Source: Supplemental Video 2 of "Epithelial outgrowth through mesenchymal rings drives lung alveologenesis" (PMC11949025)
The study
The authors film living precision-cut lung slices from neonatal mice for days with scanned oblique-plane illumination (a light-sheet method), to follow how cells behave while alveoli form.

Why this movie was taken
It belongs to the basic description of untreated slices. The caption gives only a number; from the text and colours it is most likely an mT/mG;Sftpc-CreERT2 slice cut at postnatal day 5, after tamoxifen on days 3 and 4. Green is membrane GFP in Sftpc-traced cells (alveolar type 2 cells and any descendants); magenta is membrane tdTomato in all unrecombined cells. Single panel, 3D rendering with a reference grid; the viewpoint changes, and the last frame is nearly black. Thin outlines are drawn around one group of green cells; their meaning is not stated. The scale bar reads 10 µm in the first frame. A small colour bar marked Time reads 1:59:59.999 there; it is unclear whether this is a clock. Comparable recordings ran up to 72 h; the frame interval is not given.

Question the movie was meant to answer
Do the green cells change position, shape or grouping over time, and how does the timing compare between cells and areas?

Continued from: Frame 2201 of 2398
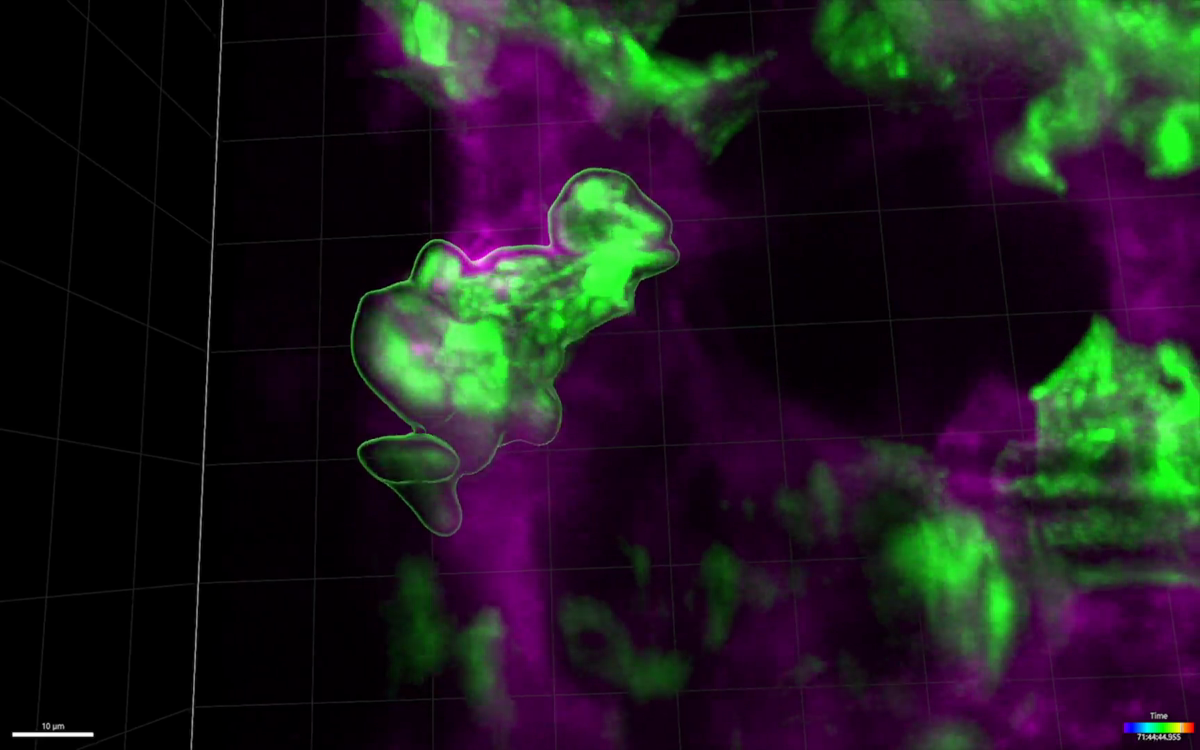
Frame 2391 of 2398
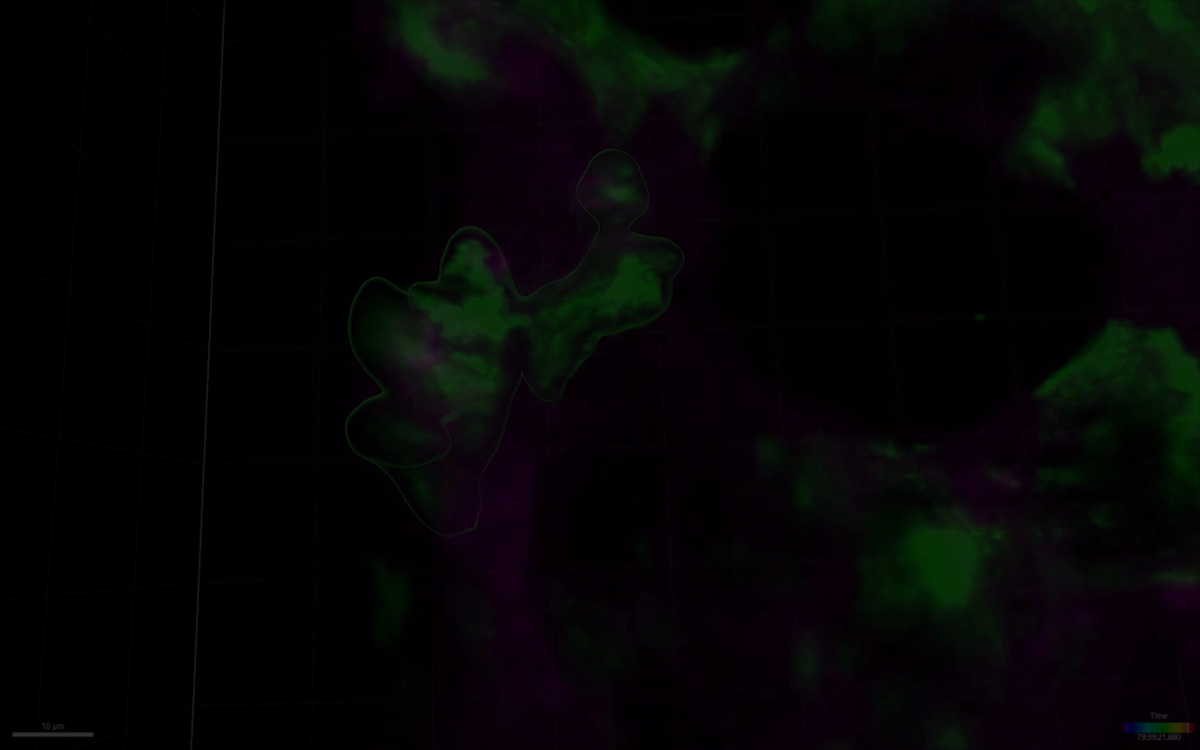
The traced epithelium keeps remodelling over its last eight recorded hours, and the outlined body now thins at its junctions instead of extending farther. By about 77 h the thick lobe at the arm's end lengthens along the wall; by 79:39 it is a small knob on a thin neck, with a tapered traced process from the neighbouring group nearly reaching it. A GFP-poor cleft also opens between arm and main body, leaving a narrow bridge. The second clip shows the arm thinning at its base over the same hours, so the cleft is real and not an effect of angle. This could be one cell retracting and thinning, or several abutting cells pulling apart. The cleft weakens my reading of the arm as an outgrowth of the body; it may include the jagged neighbour I thought had faded.

The lower oval now broadly abuts the group. The lower rounded cell, which had broadened, shows a bright core with a dim skirt, but from the second viewpoint the same cell is lengthening at this time. The core is therefore partly an elongated body seen end-on, not simple rounding up. Several deep cells fade further, through death or movement, and the airspace opening widens by about a tenth. No division is evident. The clock then stops, so the final dimming is a fade.

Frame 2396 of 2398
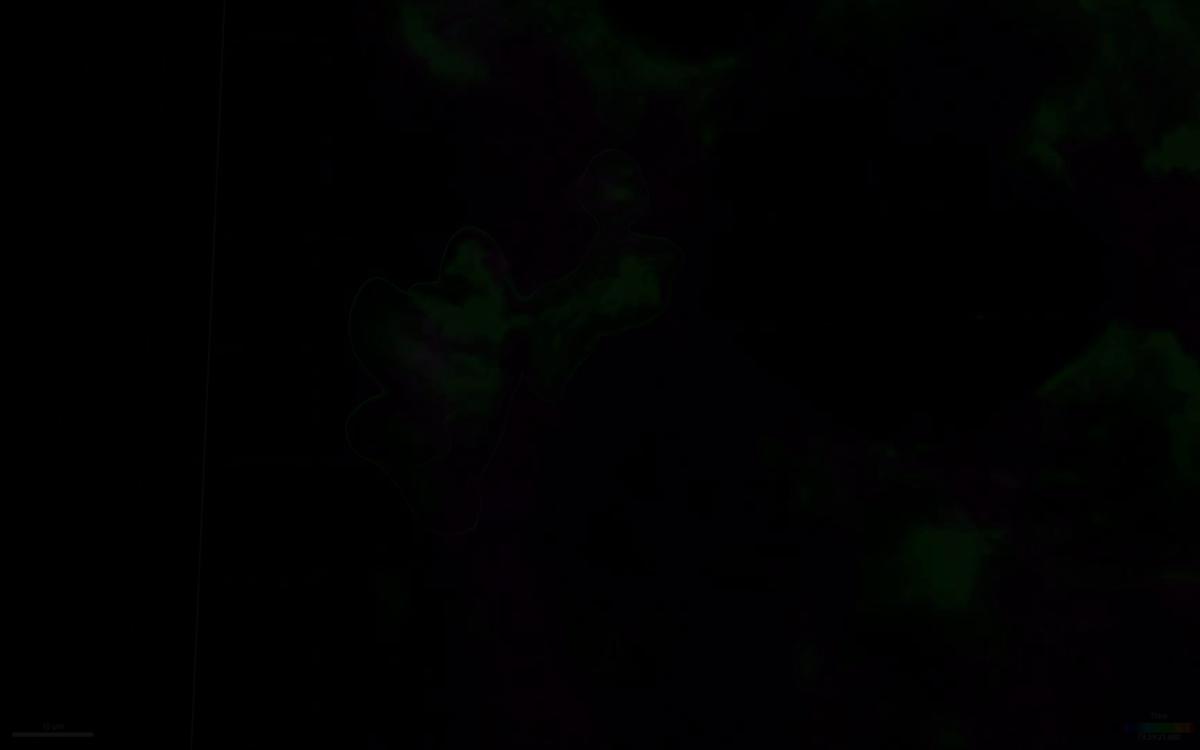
The traced epithelium does not change here: the clock stays at 79:39, every outlined contour holds its shape, and GFP and tdTomato dim together as the clip fades, so no cell is dying or losing its reporter.

The held view does qualify the end state. Strong GFP fills the main body and the arm and crosses the narrow bridge between them, but the neck below the terminal knob holds almost none. The knob may therefore be a separate cell or fragment, which weakens my reading of it as the arm's own tip. The outer lobes and lower tail are also only weakly GFP-positive, so the outline probably overstates how far traced membrane spreads.

Across the three clips, which are three views of one block of tissue, traced cells lengthen, join and separate over hours, at different times even among neighbours. That fits a mobile epithelium in a remodelling wall, though tissue drift contributes and one block cannot show how general this is. I saw no clear division, and shape alone does not establish type 1 fate.

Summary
In the alveolar wall, surfactant-producing type 2 cells share a surface with thin type 1 cells over capillaries and fibroblasts. Membrane GFP marks the Sftpc-traced lineage, not its current identity; tdTomato marks everything else. Three clips, each running from about 2 h to 79:39, follow different outlined groups within one block of tissue: the same cells and airspaces recur, and the clock values match exactly. They are three views of one slice, not three samples.

Traced cells start mostly compact, about 10–20 µm across. In clip 1 a group forms a chain by about 27 h, a branched cluster with a thin sheet by about 46 h, then thicker lobes by the end; a cell on a distant septum flattens from about 38 h and stays thin. In clip 2 cells link by about 7 h; that bridge thins at 23–27 h, recovers, and is gone by about 60 h, while a lone cell joins from the other side at 37 h. In clip 3 a body lengthens within about 20 h, gains an arm between about 45 and 72 h, then thins at its junctions. Airspace outlines change too, so active cell movement probably combines with wall deformation or drift. No division was evident.

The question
Partly. Traced cells clearly change shape and apparent grouping: compare frame 1 with 551 and 771, 791 with 1056 and 1356, and 1601 with 1901, 2201 and 2391. Some changes are seen from two angles at the same clock time, so they are not effects of viewpoint: the arm of clip 3 appears in clip 2, and clip 2's lone cell spreads toward its neighbour in clip 3. Timing is asynchronous, even between neighbours: in frame 551 the rounded cell above the group has barely moved while the group has reorganised, and in frame 1056 a chain forms beside a still-rounded lone cell. Major changes begin from under 10 h to beyond 50 h in different parts of the block.

Changes in position are less certain, because tissue drifts and cells enter from depth. Outlines change membership, sometimes break where GFP continues, and may wrap several cells, so individual migration and true contacts remain unresolved. Clustering and slow extension of epithelial cells along alveolar walls have been reported in other neonatal mouse slices (PMC6414680).

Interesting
1. Spreading looks reversible in some cells but lasting in others. The sheet in clip 1 thins by about 46 h and gathers into a lobe by 79 h, whereas the distant septal cell stays flat. Traced cells may probe the wall before committing to a type 1 shape. Moderate confidence in the shape change, low in the cause, since folding could mimic it. Test with sparse multicolour labelling and type 1 and type 2 markers on the same cells after filming.

2. Walls around one airspace are rearranged. Between about 5 and 13 h a septum merges with the far wall and a new strand appears (frame 1901); that strand later fades and two openings join (frame 2201). Walls could be remodelling, retracting under culture tension, or drifting out of view. Moderate confidence in the change, low in the cause. Test with fiducial beads, full-volume registration, and a myosin inhibitor.

3. Some traced cells dim and vanish while others appear without visible division, including an oval lost outside the wall in clip 3. This could mean death, extrusion or movement in depth. Moderate confidence that they leave view, low in why. Test with a live caspase reporter, nuclear label and deeper 3D tracking.

